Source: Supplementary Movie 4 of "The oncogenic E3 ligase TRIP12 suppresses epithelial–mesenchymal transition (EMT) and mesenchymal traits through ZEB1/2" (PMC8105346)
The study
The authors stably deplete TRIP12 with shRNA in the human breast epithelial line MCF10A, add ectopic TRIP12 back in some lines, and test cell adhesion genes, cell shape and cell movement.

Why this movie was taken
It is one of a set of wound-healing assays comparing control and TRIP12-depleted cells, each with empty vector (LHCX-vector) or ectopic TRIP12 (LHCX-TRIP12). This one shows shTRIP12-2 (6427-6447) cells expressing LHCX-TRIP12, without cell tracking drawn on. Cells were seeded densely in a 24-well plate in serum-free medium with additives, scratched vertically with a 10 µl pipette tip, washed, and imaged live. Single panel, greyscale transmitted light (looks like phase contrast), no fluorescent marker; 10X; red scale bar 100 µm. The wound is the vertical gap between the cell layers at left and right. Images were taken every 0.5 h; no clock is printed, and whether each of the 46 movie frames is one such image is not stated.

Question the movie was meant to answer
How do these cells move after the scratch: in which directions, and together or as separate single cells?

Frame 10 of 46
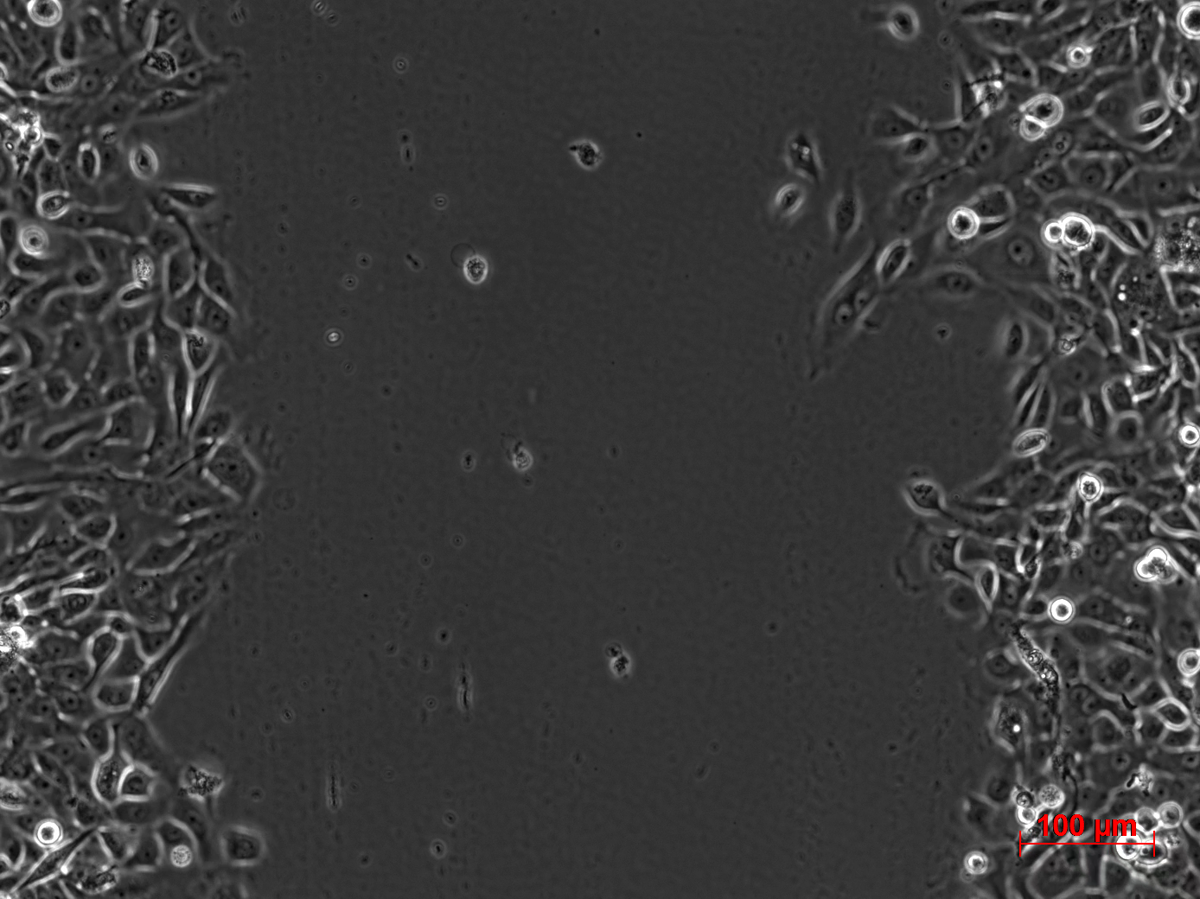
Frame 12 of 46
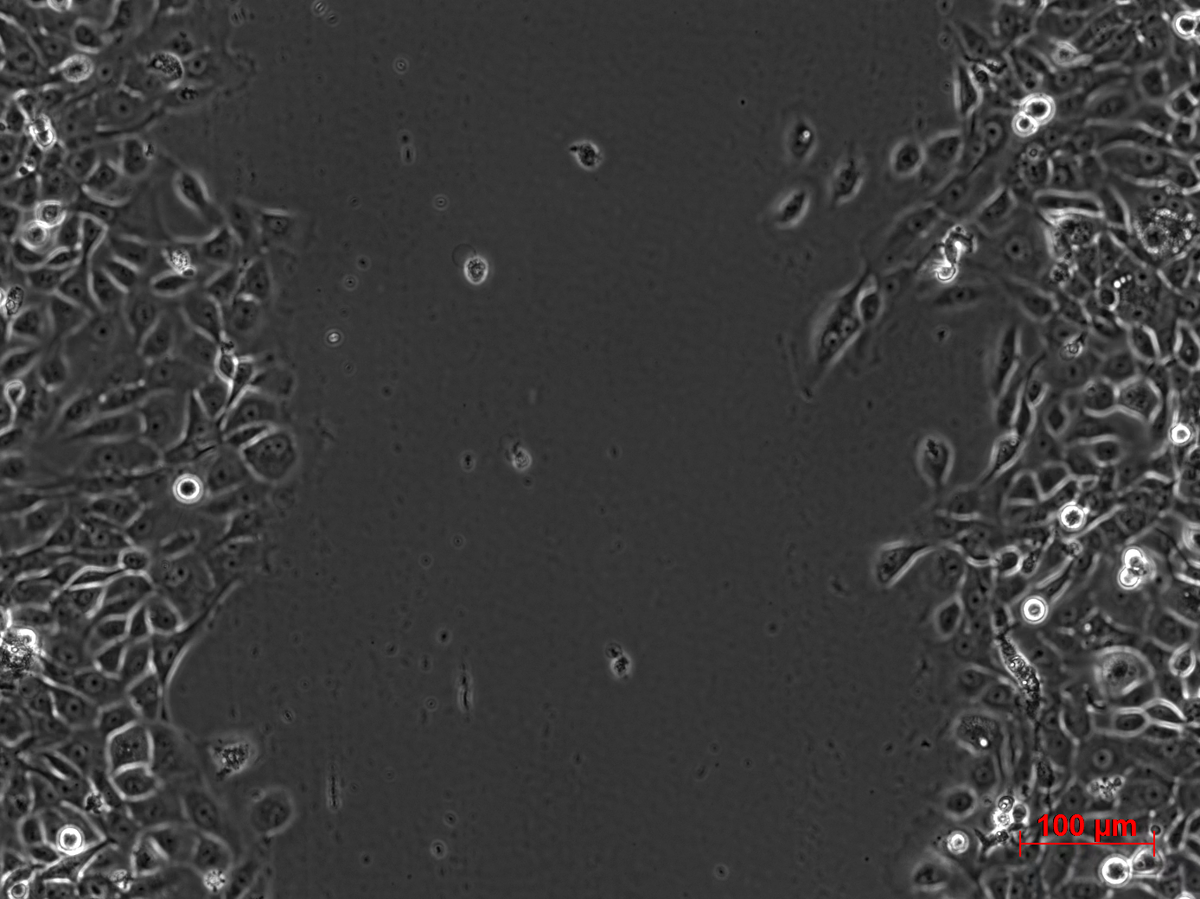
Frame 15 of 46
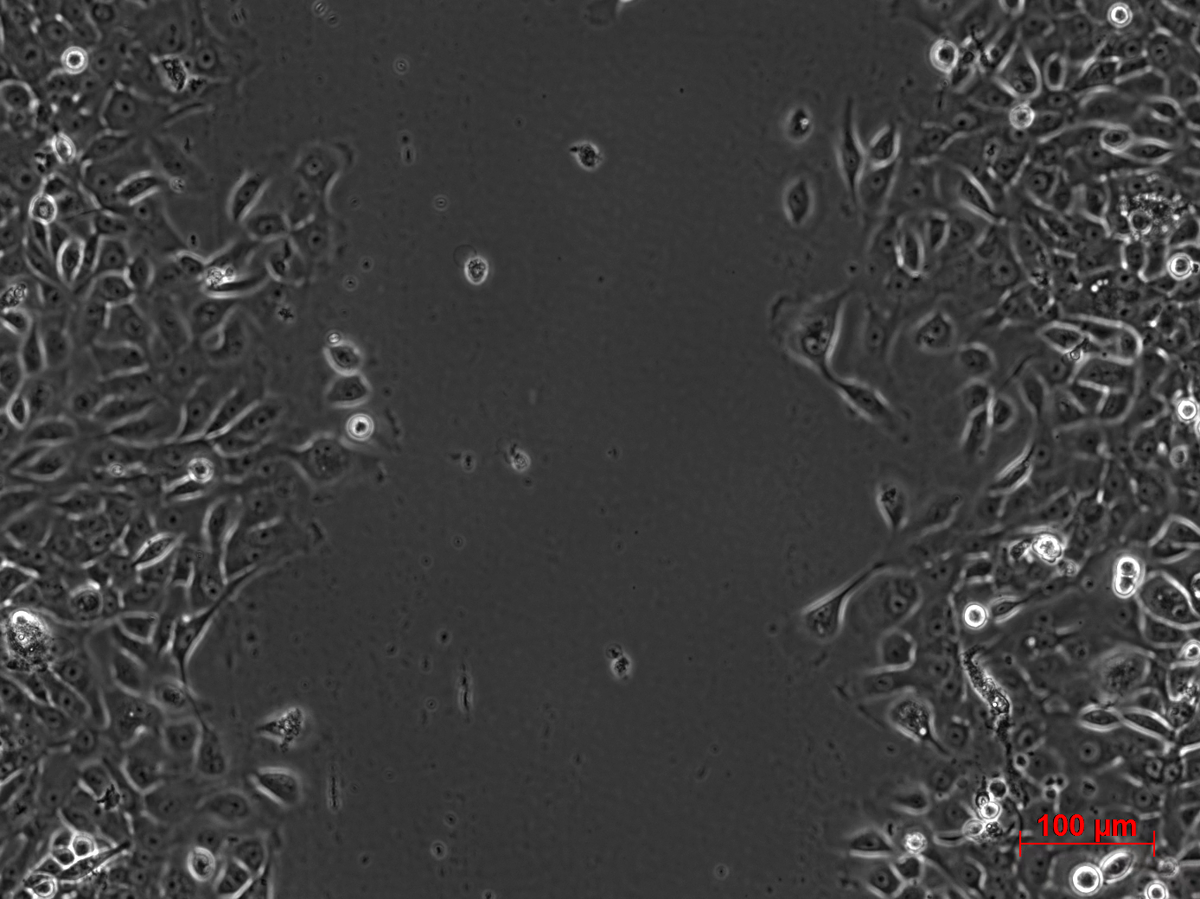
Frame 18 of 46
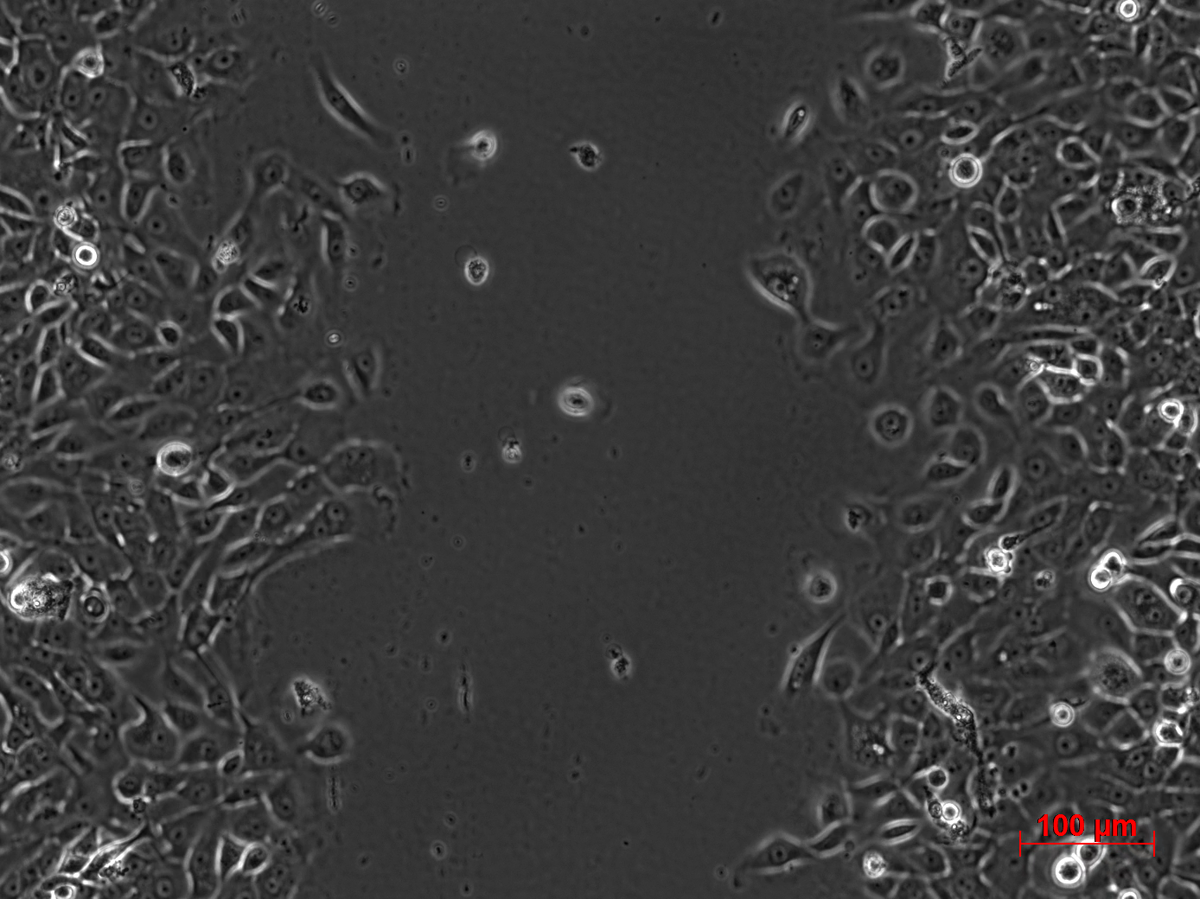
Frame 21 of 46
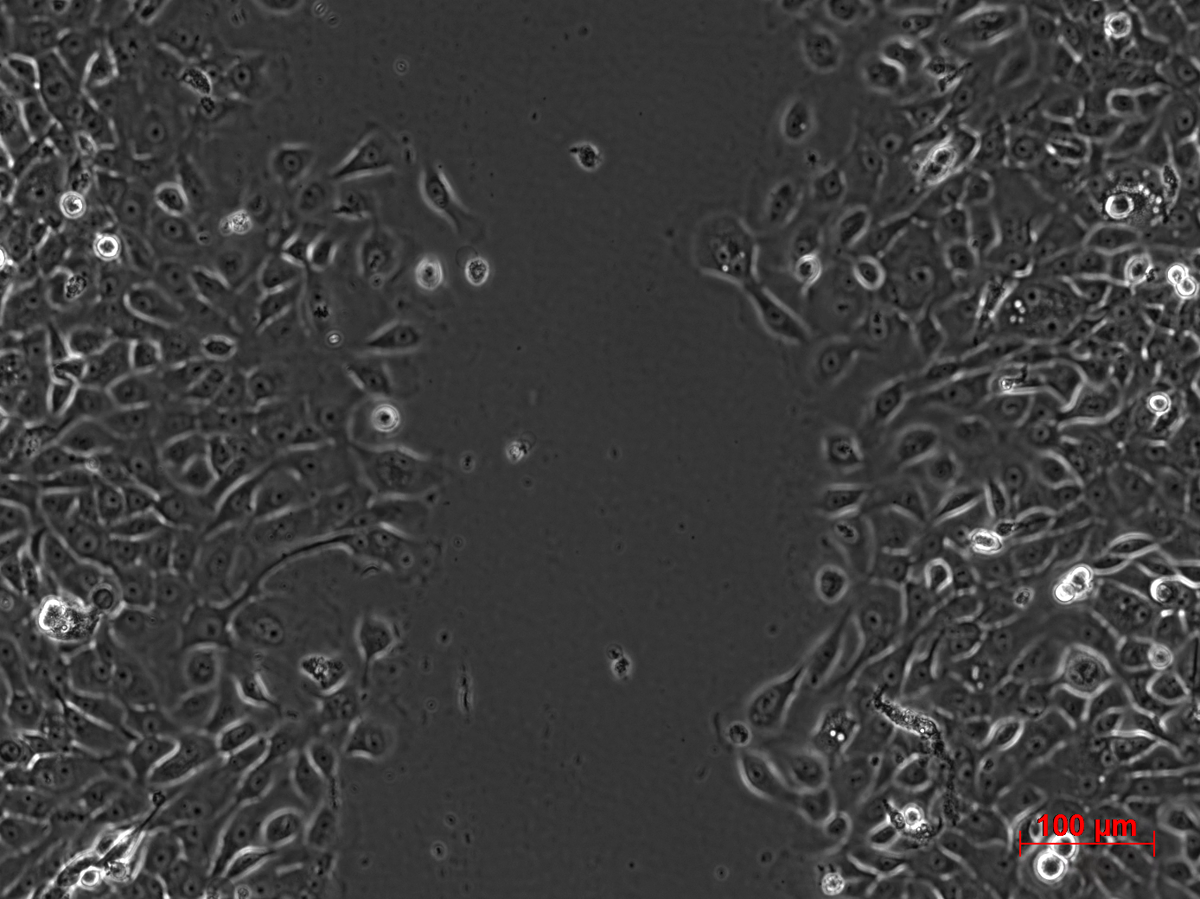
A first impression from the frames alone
Sheet flow peaks early near the front and later farther back, like a mobilisation pulse spreading into the tissue. Seen, by rough reading of the contact sheets: the bright granules move slowly toward the wound at frames 10-13, fastest around frames 23-26 (roughly 15-20 µm per frame), then slow to a few µm per frame from about frame 30, when the fronts meet. The round passenger behind moves only about 4 µm per frame through frames 24-35, speeds up to about 7 µm per frame around frames 35-41, after the front had slowed, and then nearly stops by frame 46. Their spacing across the wound axis grows by about half to two thirds between frames 24 and 31 and then shrinks slightly. Known: stretch and velocity waves travel backward in other expanding epithelia. Inference: the tissue first stretches, then relaxes by drawing rear cells forward, which could explain why flow outlasts closure. This is only two markers.

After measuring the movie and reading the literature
Two landmarks overstate a late rear surge
Two landmarks in a closing scratch wound suggested that movement reached the rear cells hours after the front, but measuring the whole sheet shows no general late surge in the rear, in this movie or in four others.

When a scratched epithelium closes, margin cells usually lead and cells behind follow. The first reader followed two landmarks in the right sheet, a flat granular cell and a round passenger about 115 µm farther back, and read a pulse spreading backward that reached the rear after the front had stopped.

First, what went against each reading. The claim needs a rear surge at frames 35-41 beyond the passenger; it is missing across the sheet. My own first alternative, that front and rear move together throughout, also failed: in five matched row bands the rear lags the front by -11, 1, 0, 10 and 11 frames.

The landmarks do move as described. The granular cell reaches about 19 µm per frame and falls to about 4; the passenger rises from 3.9 (frames 24-35) to 7.6 (35-41); their spacing goes 115, 178, 159 µm. But the average hid an earlier passenger pulse at frames 20-28, one or two frames after the granular cell's peak, and a shared trough at 32-33. Correlating the two traces gives a 12-frame lag at r=0.91, resting on about two pulses.

The whole rear band on that side did not surge late: 9 of 23 rows were faster at frames 35-40 than at 24-34, mean change -0.7 µm per frame (90% interval -1.8 to 0.4). A passenger-sized pulse planted in the same rows gave +1.9 (0.8 to 2.9), so the test could see it. None of 20 tracers released at the passenger's depth sped up by more than 2 µm per frame, and none of 20 pairs stretched 1.5-fold. In four other movies no side clearly showed the surge; Movie 3 right leaned that way (+0.5, interval including zero).

What remains is local. Rear rows near the passenger recovered modestly while lower rows slowed. The granular cell and a round neighbour moving about 15 µm per frame may have shared a brief fast stream, where velocimetry is weak. Cause is untested: no force, contact or signalling was measured.

A delay before closure in the lower sheet is possible: velocimetry suggests it, optical flow does not. That would be a case of the backward waves already described before contact in scratch wounds. Fast MDCK-like waves could not be resolved at half-hour sampling in a ~300 µm field.

The source paper's wound figures, Methods and supplementary legends give mean track velocity and directionality only. The two-marker observation stands; the sheet-wide travelling pulse with stretch and recoil is not supported.

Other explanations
1. A travelling pulse with about 12 frames of lag in this sheet, linking A's f25 peak to B's f36-38 peak: about 7%. For: two-marker correlation; lags of 10 and 11 in 2 of 5 row bands. Against: the other 3 of 5 bands give -11, 1, 0; those 2 lagging bands are not B's rows; no sheet-wide late rear pulse; B's earlier pulse with A.
2. Some front-to-rear delay before closure, especially in the lower sheet (front f13-14, rear about f24 in PIV): about 30%. For: PIV peak order and the two bands. Against: optical flow disagrees there (f8), CI -1 to 14, scatter of band lags. It would be a case of the known pre-contact backward wave.
3. Front and rear speed up together: about 45% for rows 0-600, not for the whole sheet. Whole-side lag is within 3 frames in 4 of 10 sides; r at zero lag is >=0.7 in only 3 of 10.
4. Stretch then recoil: about 8%. For: A-B spacing 178 to 159 µm. Against: median spacing of 20 matched tracers is 115, 115, 122, 124 µm at f24, 31, 41, 46 (4 of 20 shrink after f31). Counter to my reading: in Movie 1 spacing shrinks after f31 in 14 and 13 of 20 and in Movie 3 in 13 and 8 of 20, though without a clear rear surge.
5. Loose debris or tracking error: about 8%; B's track is noisy before f16 and follows local flow broadly afterwards.
6. Stage drift or repeated frames: <2%; opposite sheets move oppositely.
7. Collision geometry (front stops, rear need not): likely contributes; not separately tested.

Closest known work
PMC4109844 (opened by keyword): Zaritsky 2014, scratch wounds; backward waves of coordination, and with HGF/SF of acceleration, stretching and directionality. Same: assay and the idea of a pulse moving back. Differs: many experiments; acceleration and strain analysed only before the fronts touch, because contact perturbs local motion. Nothing robust is left as new here.
PMC5990758 (opened by keyword): Tlili 2018, MDCK strips, backward velocity waves, period about 2 h, about 10 µm/min, wavelength about 1 mm; at that speed 115 µm takes about 12 min, not resolvable at 0.5 h.
PMC7235313 (opened by keyword): Khataee 2020, model of delayed onset in the bulk; onset, not post-closure.
PMC8548211 (search listing only, not opened): ERK waves in collective migration.

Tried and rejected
My own first reading, that front and rear move together throughout: withdrawn; matched row-band lags are -11, 1, 0, 10, 11. Two-marker cross-correlation alone (lag 12, r=0.91): about two pulses only. Whole-sheet lag as a cross-movie test: planted lags on real residuals are recovered with tight CI in M1 (both sides), M3 left, M10 left, and moderately in M4 right (6: CI 3-10; 10: CI 7-12), M2 left and M10 right, but CI spans nearly the whole range or crosses 0 in M4 left, M2 right and M3 right, so nulls there are uninformative. The synthetic control used ideal texture. A planted late pulse on M1 right yields only -0.1, so the late-minus-earlier statistic must be compared with its own planted value. Automatic linking of bright bodies: rear-right means 2.8, 4.7, 3.2, 3.3, 3.4 at f14-20, 20-24, 24-30, 30-35, 35-41, n 3-14, weak. Strain kymographs: no coherent backward band by eye, not quantified. PIV at A f24-26 rejected.

